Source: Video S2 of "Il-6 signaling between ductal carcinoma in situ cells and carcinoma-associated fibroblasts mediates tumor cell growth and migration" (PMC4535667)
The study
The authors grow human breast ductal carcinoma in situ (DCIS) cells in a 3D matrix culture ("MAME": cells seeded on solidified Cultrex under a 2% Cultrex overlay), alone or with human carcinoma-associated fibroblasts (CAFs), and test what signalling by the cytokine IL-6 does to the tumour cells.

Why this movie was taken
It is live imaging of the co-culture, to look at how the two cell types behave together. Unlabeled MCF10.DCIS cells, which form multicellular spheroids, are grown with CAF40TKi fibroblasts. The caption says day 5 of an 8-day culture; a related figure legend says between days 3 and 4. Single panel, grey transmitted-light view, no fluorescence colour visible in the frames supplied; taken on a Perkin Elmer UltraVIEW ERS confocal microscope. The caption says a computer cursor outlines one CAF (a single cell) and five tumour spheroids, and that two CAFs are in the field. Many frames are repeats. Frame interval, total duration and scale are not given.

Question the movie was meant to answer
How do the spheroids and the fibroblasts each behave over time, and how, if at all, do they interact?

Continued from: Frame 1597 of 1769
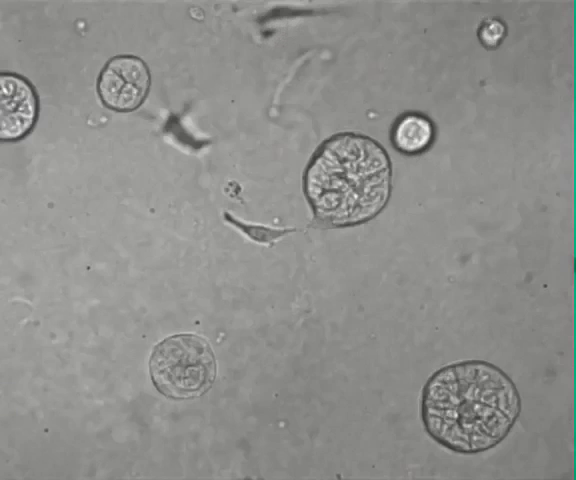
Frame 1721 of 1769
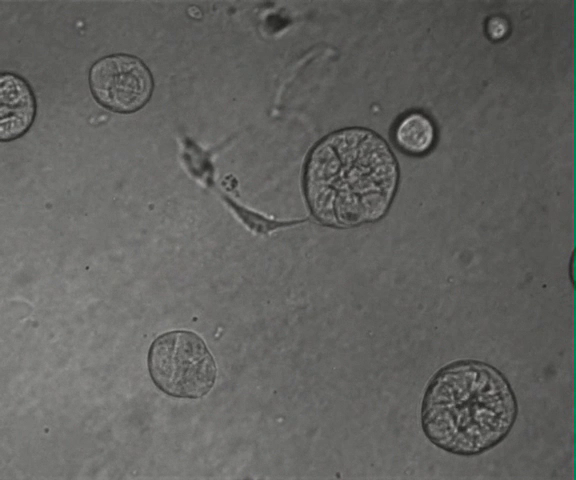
The outlined CAF again returns to the central group, and the replay separates the steps. It first elongates toward the front cell until its leading end meets or overlaps that cell's tip. The front cell's tip then pulls back, briefly opening a gap, before the two join again in one line. The CAF withdraws from the small spheroid, and only afterwards does its body shorten and thicken near the contact, while side processes come and go. Protrusion, rear release and then actomyosin contraction fit this order. The front cell's recoil could be a response to touch or an ordinary retraction. Its body barely travels, so the CAF does most of the closing; what guides it is unknown, and overlap in depth could still mimic contact.

The front cell's rear thread becomes a continuous taper to the central spheroid as the granular wedge disappears. The wedge cell may have been drawn back in by cohesion, or joined to this process.

The dark cell at the upper edge contracts. The largest spheroid keeps turning in its usual sense, fading late in the interval; in the lower small one, curved borders give way to changing clefts without an in-plane turn, and one side flattens slightly. The small spheroid the CAF left widens by nearly a tenth, so any size gain does not require lasting contact, though focus may contribute. No invasive strands form there.

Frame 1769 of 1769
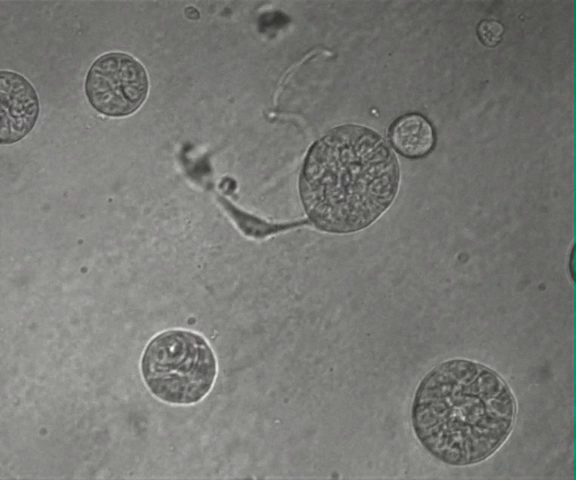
The chain of CAF, front cell and central spheroid settles, while the tumour cells keep moving vigorously inside their spheroids. The front cell stays bent in place, its rear process anchored at the spheroid's lower corner, so stable adhesion with balanced tension is likely. The CAF stays compact at the other end without net travel. It is blurred, so true contact remains unproven, as does the front cell's identity.

After an early refocus, the focus looks steady, yet cell borders still rearrange from moment to moment, so my caution that refocusing might account for the churning can be relaxed. The lower small spheroid passes from scattered clefts to nested arcs, fitting neighbour exchange or tumbling out of the plane. The largest no longer shows its steady in-plane turning; it becomes briefly angular, then rounds up around a persistent bright centre, which modestly favours a rosette or small lumen.

Over the movie, CAFs explore and return while DCIS spheroids grow, churn or rotate, and stay cohesive. Any protrusion toward the CAF is confined to the central spheroid; IL-6's role is untested here.

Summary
DCIS cells adhere into cohesive spheroids that grow, rearrange and in places rotate internally, while single fibroblasts extend, grip and retract through the gel. Frames 1–1397 hold the recording with annotation holds, and 1405–1769 replay it, so frame numbers give order but not elapsed time.

The outlined CAF touches the central spheroid at frame 1 and has left by 501. It explores the gel, shifts toward a small spheroid by 1169, and rejoins the central group by 1341. Meanwhile a spindle-shaped cell starts to protrude from the central spheroid before the CAF lets go (1405–1485), rounds up and re-extends (809–901), and resolves into a front unit and a conical base (945). Its link thins to a trace only briefly before 1169, then becomes continuous by 1341. The CAF's first meeting with the front cell breaks as that cell's tip recoils, then re-forms (1217–1341). CAF, front cell and spheroid end as an apparent chain (1769).

By the last images before the late refocus (1721), the central spheroid and the small one the CAF visited are roughly 16–18% wider than at the start, the largest about 10% and the lower small one about 4%, probably mainly by proliferation. The largest spheroid turns steadily in one sense for much of the movie, about 4° per frame outside the holds, and no invasive strands leave the untouched spheroids.

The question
The movie answers this partly. Behaviour is clear: the CAF is motile and repeatedly remodels its processes (501, 1169, 1341), whereas spheroids stay in place, grow and churn internally (compare 1 with 1769).

Interaction is less clear. The CAF starts at the central spheroid, leaves and returns, and only that spheroid sends out a protrusion, mostly toward the CAF (681, 901, 1485). That suggests local interaction, but it is one example, and the protrusion is not simply pulled out, since it starts before the CAF leaves and holds its length after the strands fade. At the end the CAF and front cell may merely overlap in depth, and the front cell could be the second CAF or a tumour cell. The two widest-growing spheroids are also the two the CAF approached, but four spheroids are too few to read that as a CAF effect. The same study's movie of DCIS cells alone also shows rotating spheroids, so rotation does not need fibroblasts. Attraction is unproven, and without IL-6 blockade the movie cannot show what CAF signals contribute.

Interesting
1. The largest spheroid, untouched by any visible CAF, rotates coherently inside a stationary smooth outline (809–945, 1485–1569), while the central one turns the opposite way for part of that time (809–901). The lower small spheroid shows no in-plane turn, so it may tumble out of plane or exchange neighbours. I am confident of the largest spheroid's rotation, less so of the others. Nuclear tracking in 3D, with and without CAFs or myosin inhibition, would separate these modes.

2. The cell leaving the central spheroid stays tethered through rounding, near-separation and reconnection (901–1341). One nucleus-like outline before rounding and two units afterwards (809–945) suggest it may have divided; otherwise it could be a leader with a follower, or a resident CAF. I am confident of the sequence, but not of division or identity. Differently labelled tumour cells and CAFs, with a chromatin marker and E-cadherin and vimentin staining, would decide.

3. A curved strand near the central spheroid persists throughout. A CAF process points to its lower end at 1169, and it appears to reach the spheroid at 1769. It may be strained matrix or an old migration track that guides cells. My confidence is low, since debris or refocusing could explain it. Labelled matrix and bead-displacement imaging would test this.

